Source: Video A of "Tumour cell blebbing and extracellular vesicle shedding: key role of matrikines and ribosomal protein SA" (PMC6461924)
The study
The authors add elastin degradation products (EDPs, fragments of the extracellular matrix protein elastin) to cultured human tumour cells and examine cell shape, the cell surface and what cells release.

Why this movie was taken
It is an untreated control, with no EDPs added, for comparison with EDP-treated cells. It shows an HT-1080 human fibrosarcoma cell stably expressing GFP-Hsp90 (green, reports the location of the chaperone Hsp90), grown on a dish and filmed live by spinning disk confocal microscopy (63x oil objective). Z-stacks with 0.5 µm steps were rendered in 3D with Imaris; single panel, apparently an oblique or side view. The Methods state one stack about every 22 s for 20 min, but the printed clock runs from 0 to 2 min over 121 frames (about 1 s per frame), so the true timing is unsure. The printed scale bar is 30 µm. The rainbow bar labelled Time is not explained in the paper.

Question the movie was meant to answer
What do the shape and surface of an untreated cell look like, and how, if at all, do they change over time?

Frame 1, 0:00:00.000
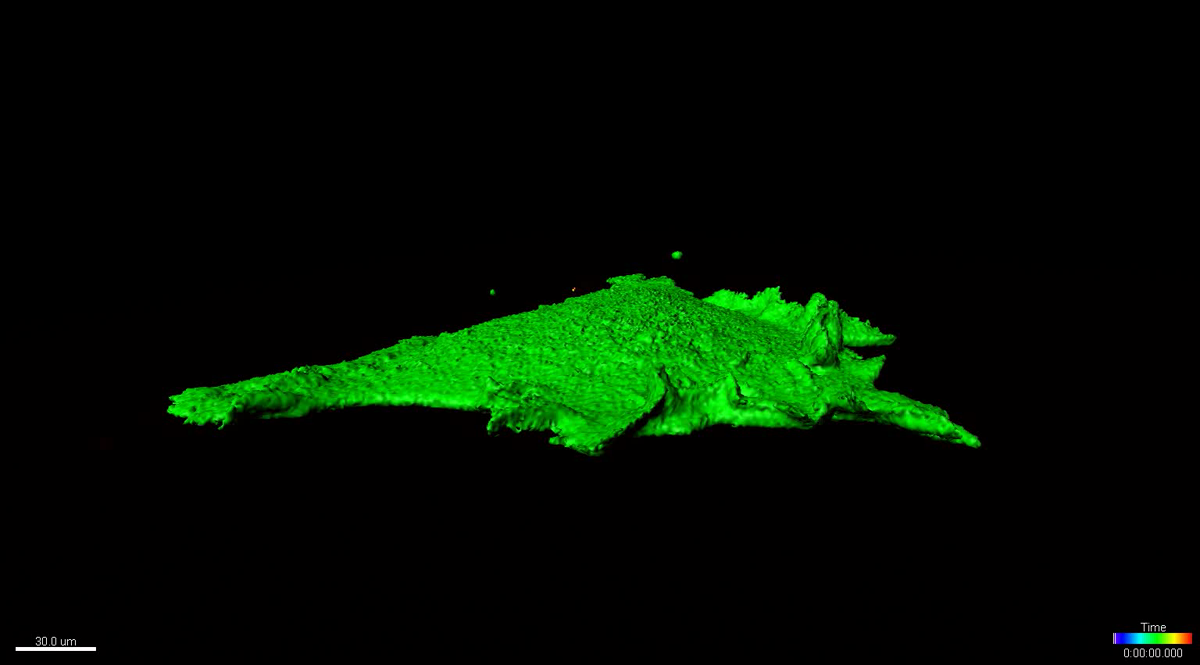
This HT-1080 fibrosarcoma cell is well spread and adherent, held in an elongated, many-armed shape by its actin cytoskeleton and its attachments to the dish. Hsp90 is an abundant, mainly cytosolic chaperone, so GFP-Hsp90 fills the cytoplasm and the rendered surface approximates the cell's outline; it does not mark the plasma membrane itself. In migrating mesenchymal cells generally, actin polymerisation pushes out lamellipodia and ruffles, adhesions anchor them, and myosin contraction pulls in the rest.

The cell body rises to a broad hump, probably over the nucleus, and thins into a long process at one end. The other end splits into several tapering arms beside an upright fold that looks like a dorsal ruffle. This asymmetry suggests a polarised cell with its active front at the branched end, but one frame cannot give a direction of travel. No large rounded blebs are evident, and the fine surface grain may come partly from thresholding. A few specks lie detached above the cell; they could be released vesicles, debris or noise. The printed bar implies a length near 300 µm, surprisingly large for this line.

Without EDPs, the cell provides the baseline for shape, surface activity and shedding. The question is how much these change spontaneously.

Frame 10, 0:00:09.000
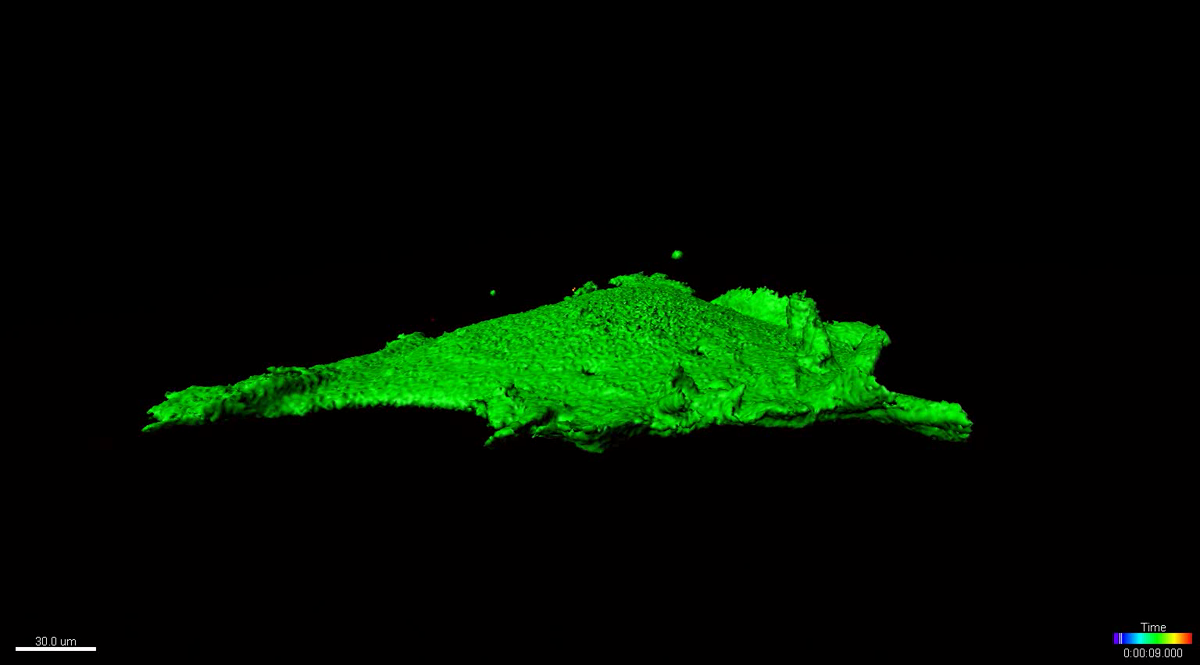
The untreated cell is actively remodelling its edges while its central hump holds its shape, so spontaneous protrusion and ruffling belong to the baseline. At the branched end, two pointed arms become joined: cytoplasm bridges the cleft between them, leaving a small hole that shrinks almost shut. Branched actin growth probably pushed a thin lamella across the gap. A new sheet also spreads over the base of the lower arm, while the upright fold narrows and the large flank fold flattens into smaller wrinkles, as dorsal ruffles do when their actin disassembles.

On the hump's near face, two small pits deepen. They are probably pockets just under the surface that exclude GFP-Hsp90, such as vacuoles, though true surface dips would look the same.

The opposite process lengthens by roughly 9 µm on the printed bar, so the branched end is not the only active front, weakening my earlier reading of polarity. That advance in 9 s would be implausibly fast for actin-driven protrusion; a longer real interval fits better.

No rounded blebs or clear new shedding appear. The two main specks stay put, arguing against freely diffusing vesicles.

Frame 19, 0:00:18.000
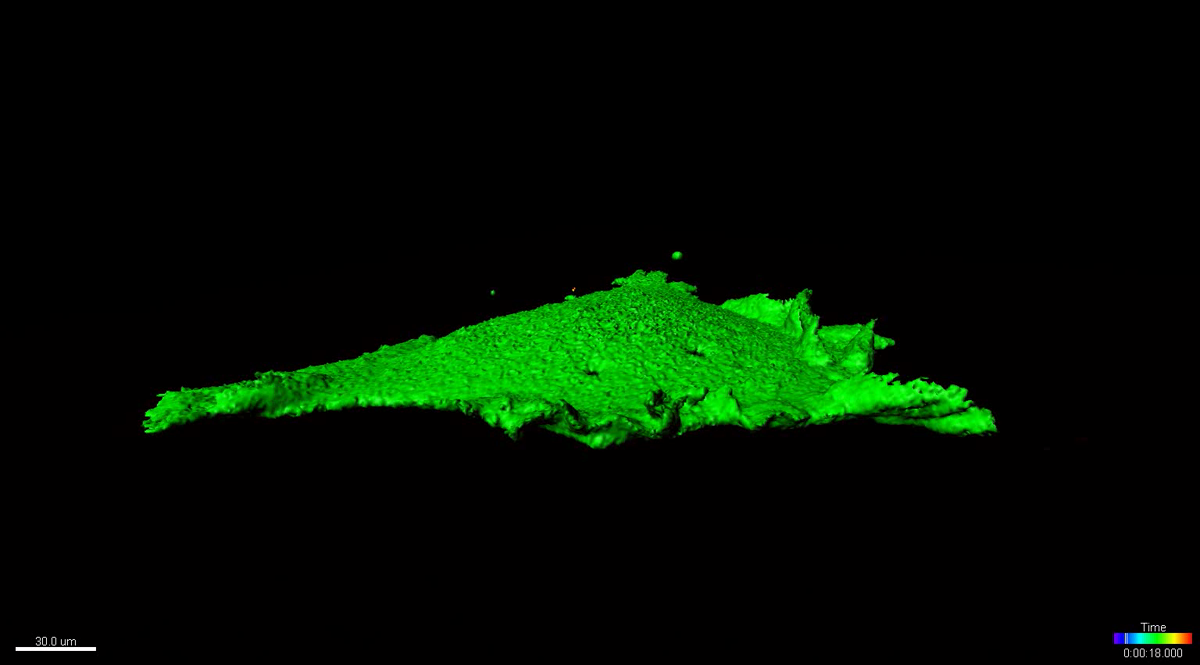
The cell is concentrating its protrusion on the lower arm of the branched end, turning a narrow process into a broad, fan-like lamella. The sheet at the arm's base keeps spreading outward until it merges with the arm's upper lobe, fairly abruptly near the end of the interval. Its ragged front suits a ruffling lamellipodium, probably driven by Arp2/3-branched actin, with GFP-Hsp90 simply following as cytoplasm fills it. The arm's tip also advances about 9 µm on the printed bar, again suggesting the clock understates real time.

Nearby, the upright fold thins into jagged peaks and the upper arm narrows to a short spike, as though those areas are losing cytoplasm or collapsing. The opposite process stops lengthening, which swings the evidence back toward the branched end as the main front.

Along the near flank, folds recede toward the base and a fine spur disappears, probably by retraction. The hump holds steady, the specks stay in place, and no rounded blebs or clear shedding appear.

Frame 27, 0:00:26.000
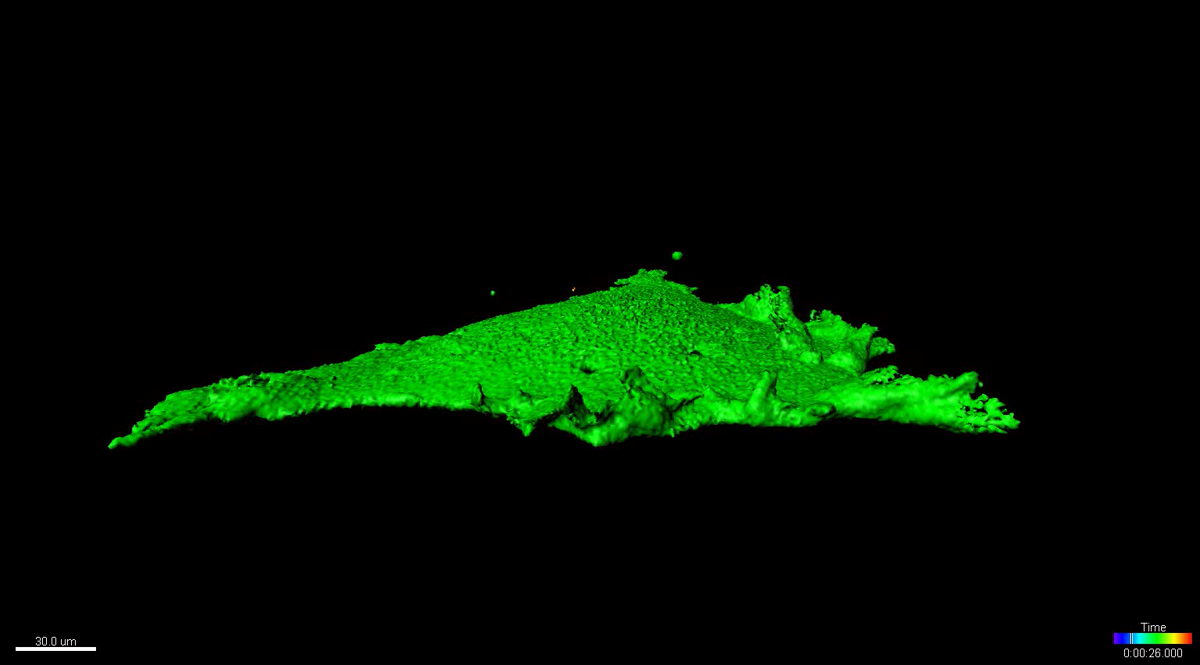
The cell is stretching from both ends, so protrusion is not confined to one front. The opposite process resumes lengthening, gaining about 12 µm on the printed bar, mostly late, and sharpens into a thin, bent tip. This undercuts my last reading that its pause favoured the branched end as the main front.

At that branched end, the lower arm's lobes join into a broader lamella that advances roughly 8 µm, while its margin becomes lacy. Thin actin-rich lamella excludes much cytoplasm, so GFP-Hsp90 there may fall below the surface threshold; the gaps need not be real holes. A small spur emerges between the arms and becomes a ragged sheet, while the upper arm's pointed spike blunts.

Along the near flank, folds rise again and a finger-like ridge stands up, probably renewed ruffling driven by actin assembly. These fold and flatten repeatedly around a stable hump, whereas blebs would be rounded, and none are evident. No clear shedding appears either.

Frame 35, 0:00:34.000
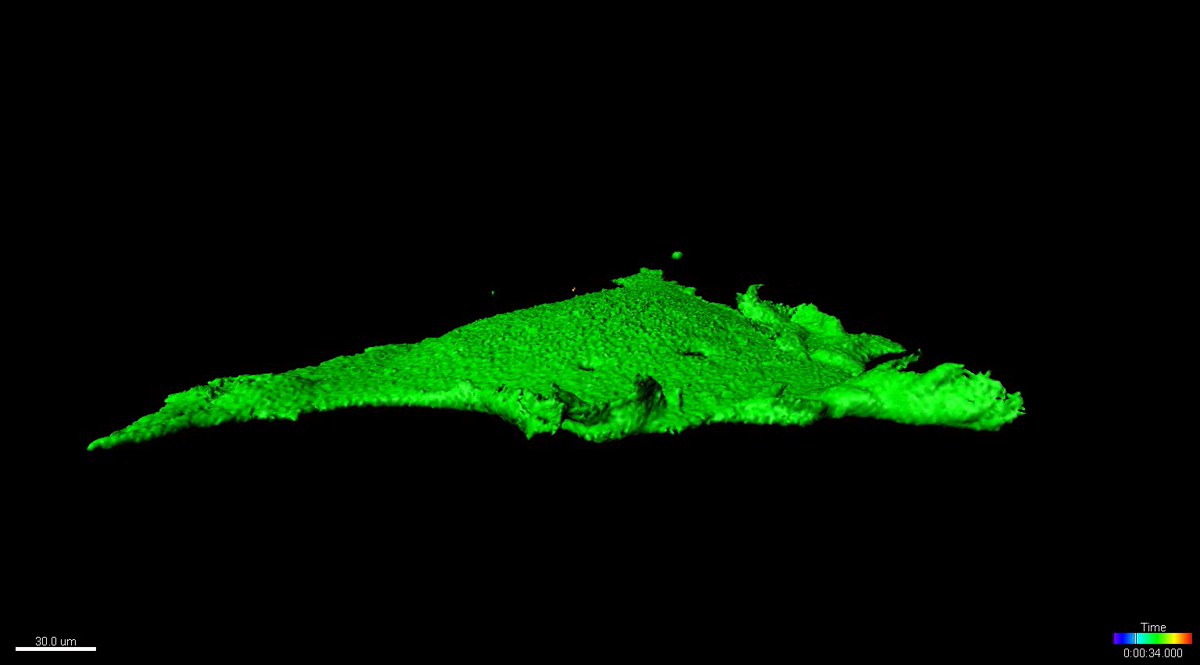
The cell is consolidating its lower arm, filling and thickening the lamella it has already extended. The lacy margin closes progressively into a continuous, paddle-shaped sheet while its front gains only about 2 µm on the printed bar. Cytoplasm carrying GFP-Hsp90 is probably flowing into thin lamella behind a stalled edge, which supports my reading that many gaps were regions below threshold. An edge ruffling upward and folding back could thicken it too. The margin stays broad and ragged, unlike a smooth, spherical bleb.

The opposite process keeps lengthening fairly steadily, by about 8 µm, so the cell still extends at both ends. The upper arm tapers to a point again, while the spur between the arms shrinks and then reappears as a thin twig.

Along the near flank, the finger-like ridge sinks away and neighbouring folds lower, consistent with actin disassembly in short-lived ruffles. The hump holds steady, and no clear shedding appears.

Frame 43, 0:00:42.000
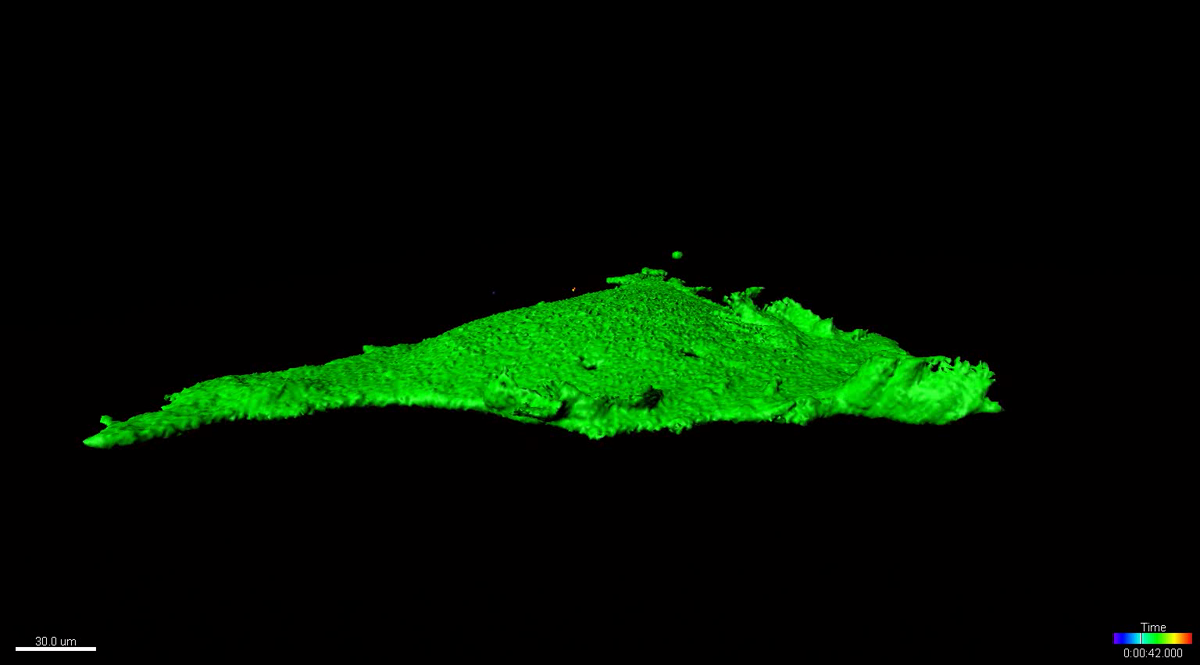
The cell's lower arm switches from advance to retraction, and its lamella folds upward and backward. The broad margin withdraws about 11 µm on the printed bar while the sheet rises, creases diagonally and covers the cleft and twig beside the upper arm. This favours the ruffling explanation I raised last time: a weakly anchored edge probably lifts and is carried rearward by actin flow and myosin pull, though the oblique view cannot show whether the arms truly fuse. The upper rim turns lacy again, as a thinning lamella would. A small pointed spur emerges low at the front midway through, either new protrusion or a tip left attached as the sheet withdraws.

The opposite process gains a few micrometres, slips back slightly and ends blunter with a tiny upright projection, so its sustained extension is faltering. Along the near flank, a hanging lobe retracts and folds onto the surface. The hump remains stable, with no rounded blebs or clear shedding.

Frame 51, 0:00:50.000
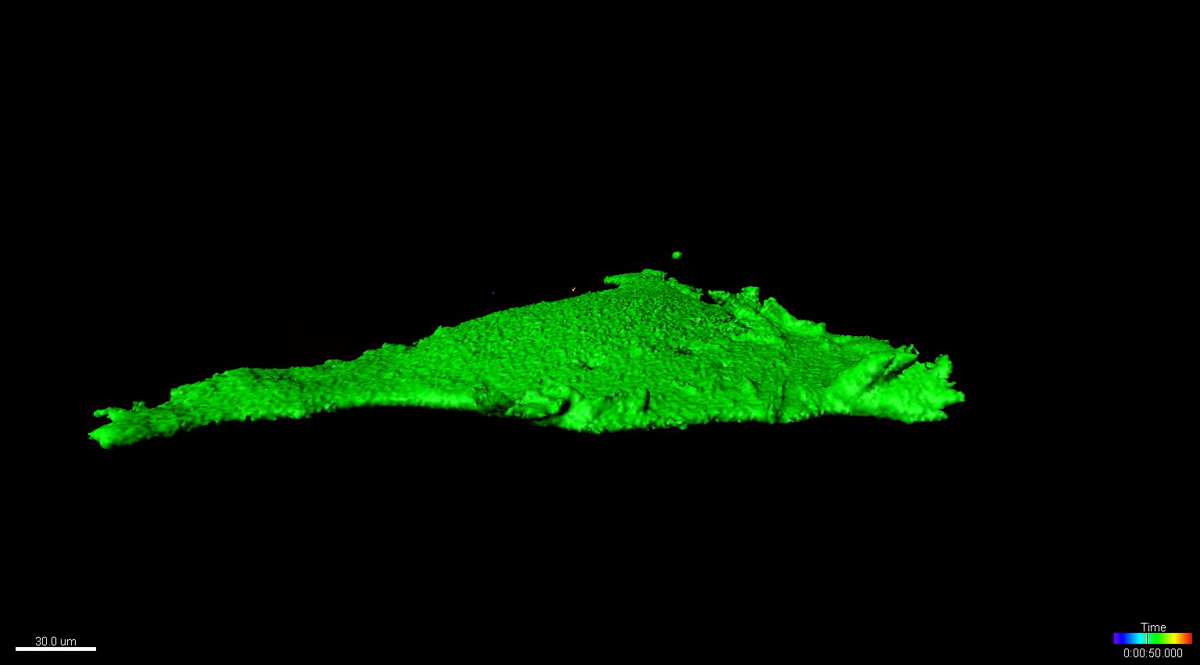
The cell keeps withdrawing its lower arm, and the retracting lamella frays into points. The leading spur holds nearly still at first, sharpening as the margin beside it pulls back, then recoils abruptly by roughly 7 µm on the printed bar. The arm loses about 14 µm in all. This lag and recoil favour my earlier alternative that the spur was a tip left attached: myosin tension probably built up until an adhesion released, though adhesions are unlabelled. The lacy upper rim erodes into a notch, and the diagonal crease deepens into a cleft between fold and sheet, so the earlier covering looks more like overlap than lasting fusion.

The opposite process also stops extending, shortening by about 2 µm while its end splits into two blunt points. Both ends thus now pause or retract, arguing against steady migration one way. The flank hollow closes to a slit as folds shift. The hump stays stable, with no rounded blebs or clear shedding.

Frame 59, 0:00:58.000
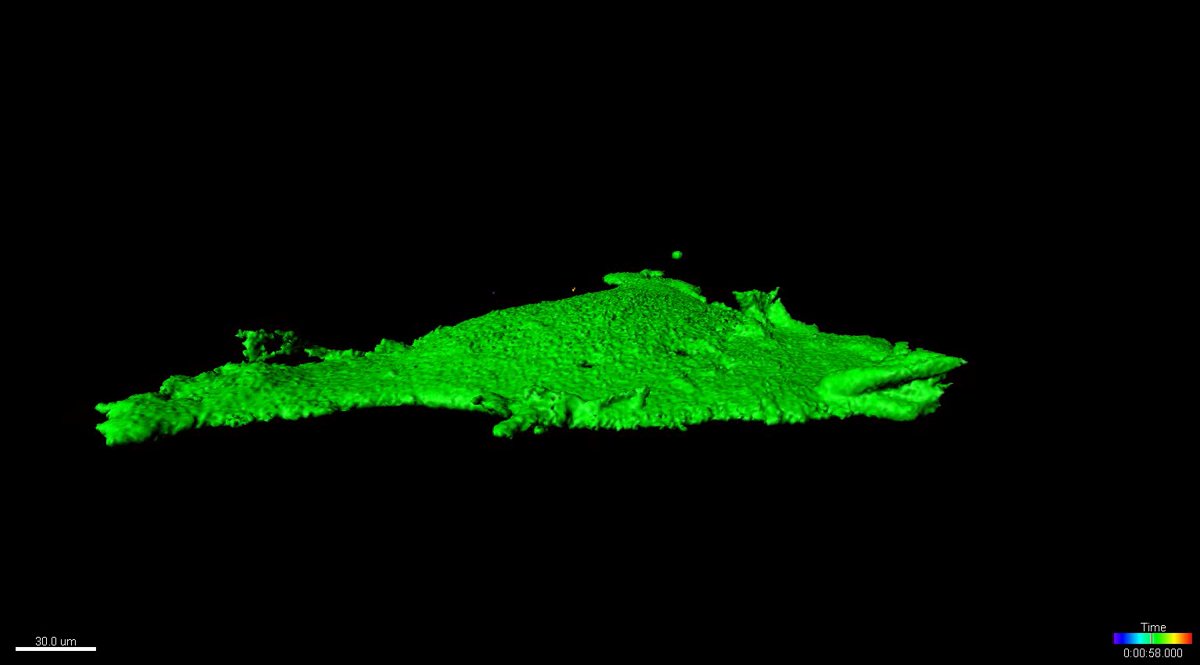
The cell starts new protrusions along its sides while the lower arm keeps reorganising. In that arm, the upper fold extends forward by roughly 18 µm on the printed bar into a pointed ridge, while the sheet beneath shortens and shrinks, leaving a fine spike at its front. The ridge's tip thus replaces the sheet as the arm's leading point, and the arm's overall reach hardly changes. The cleft between them lengthens and swings nearly parallel to the dish, supporting overlap rather than fusion. Probably the ruffle's actin is still assembling, or more of the sheet's rim is rolling up into it, as the weakly anchored sheet is drawn back.

A lacy sheet appears fairly abruptly along the far side of the opposite process, and a spur pushes from the near flank beside that process, then thickens into a ragged foot. Both could be new lamellae. The lacy patch looks nearly detached at times but stays close to the process, so thin cytoplasm with GFP-Hsp90 near the surface threshold explains it better than shedding, though the view cannot exclude release.

The upright fold flares again, and the process tip ends slightly shorter and blunter. The hump remains stable, with no clear rounded blebs.

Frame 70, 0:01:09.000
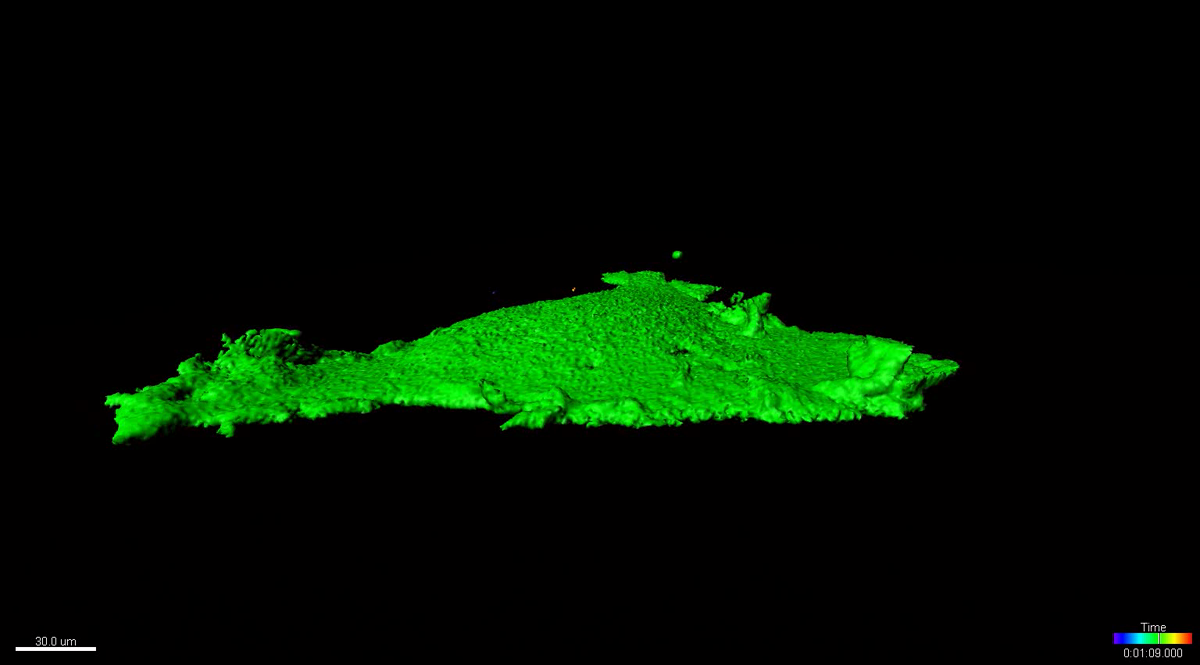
The cell rolls its ruffle back over the lower arm while a thin spike beneath survives and widens into a sheet. The pointed ridge I described last time first blunts, then broadens and folds rearward into a sharp-edged flap on the dorsal surface, its tip retreating about 20 µm on the printed bar. Rearward actin flow and myosin pull probably carry this unanchored sheet back. The fine spike at the front of the withdrawn sheet holds its place through most of the interval, as an attached tip would, then fills out late and fairly abruptly into a pointed sheet. Fresh actin assembly probably widens it, though thin lamella rising above the surface threshold could look the same. The arm therefore keeps almost its full reach.

Along the opposite process, the lacy patch fills in, broadens and becomes continuous with the cell as a thick, ragged ruffle. This strongly favours attached lamella over shedding. The process tip meanwhile retracts about 4 µm, and a small spur appears beneath the process.

The near-flank foot narrows to a point, and the upright fold collapses partly before rising again, narrower. The hump stays steady, with no clear rounded blebs.

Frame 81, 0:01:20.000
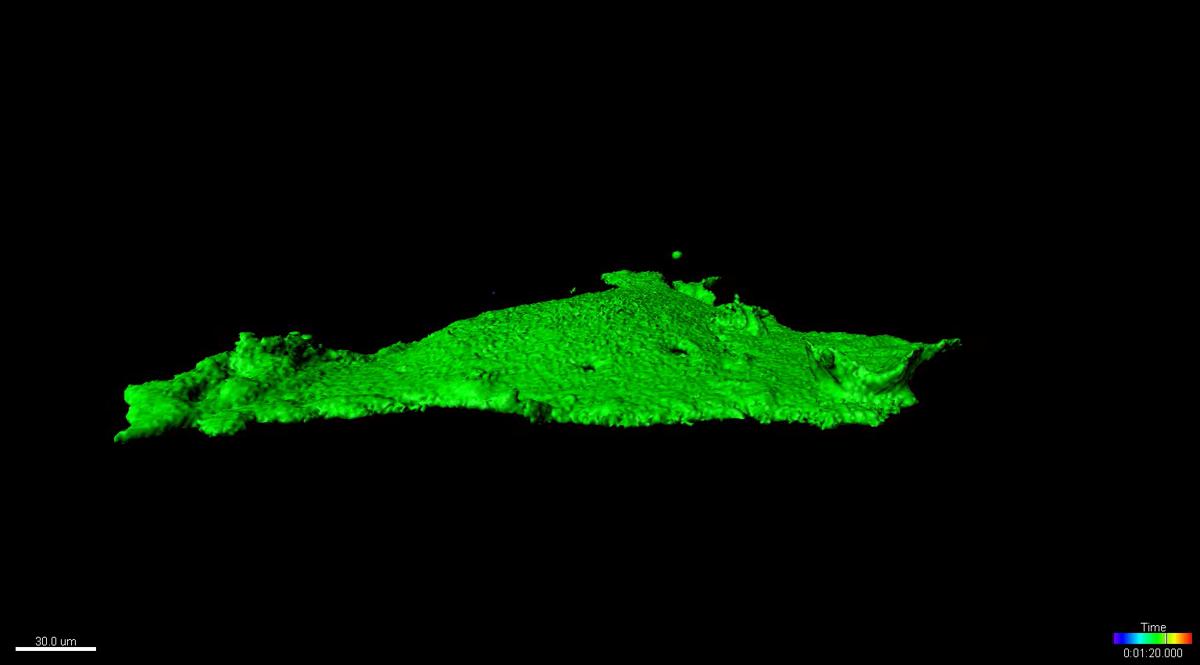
The cell dismantles one dorsal ruffle on the lower arm and raises another just ahead of it. The flap I described last time narrows from its front edge, then frays into jagged peaks and sinks to a small remnant, probably as its actin disassembles and its cytoplasm drains into the arm. From midway, the edge of the newer sheet ahead lifts and curls into a concave rim that runs out to a thin, pointed tip. The tip's reach barely changes, so fresh actin growth here seems to go into upward folding more than outward advance. This looks like repeated ruffling at one site.

At the opposite end, the upper point rounds off and retracts about 7 µm on the printed bar while the lower tip holds and thins to a spike, suggesting tension against a remaining adhesion. The near-flank foot withdraws quickly, early in the interval, so it was short-lived, and the upright fold collapses to a low stub. The hump and main speck stay put, with no clear blebs or shedding.

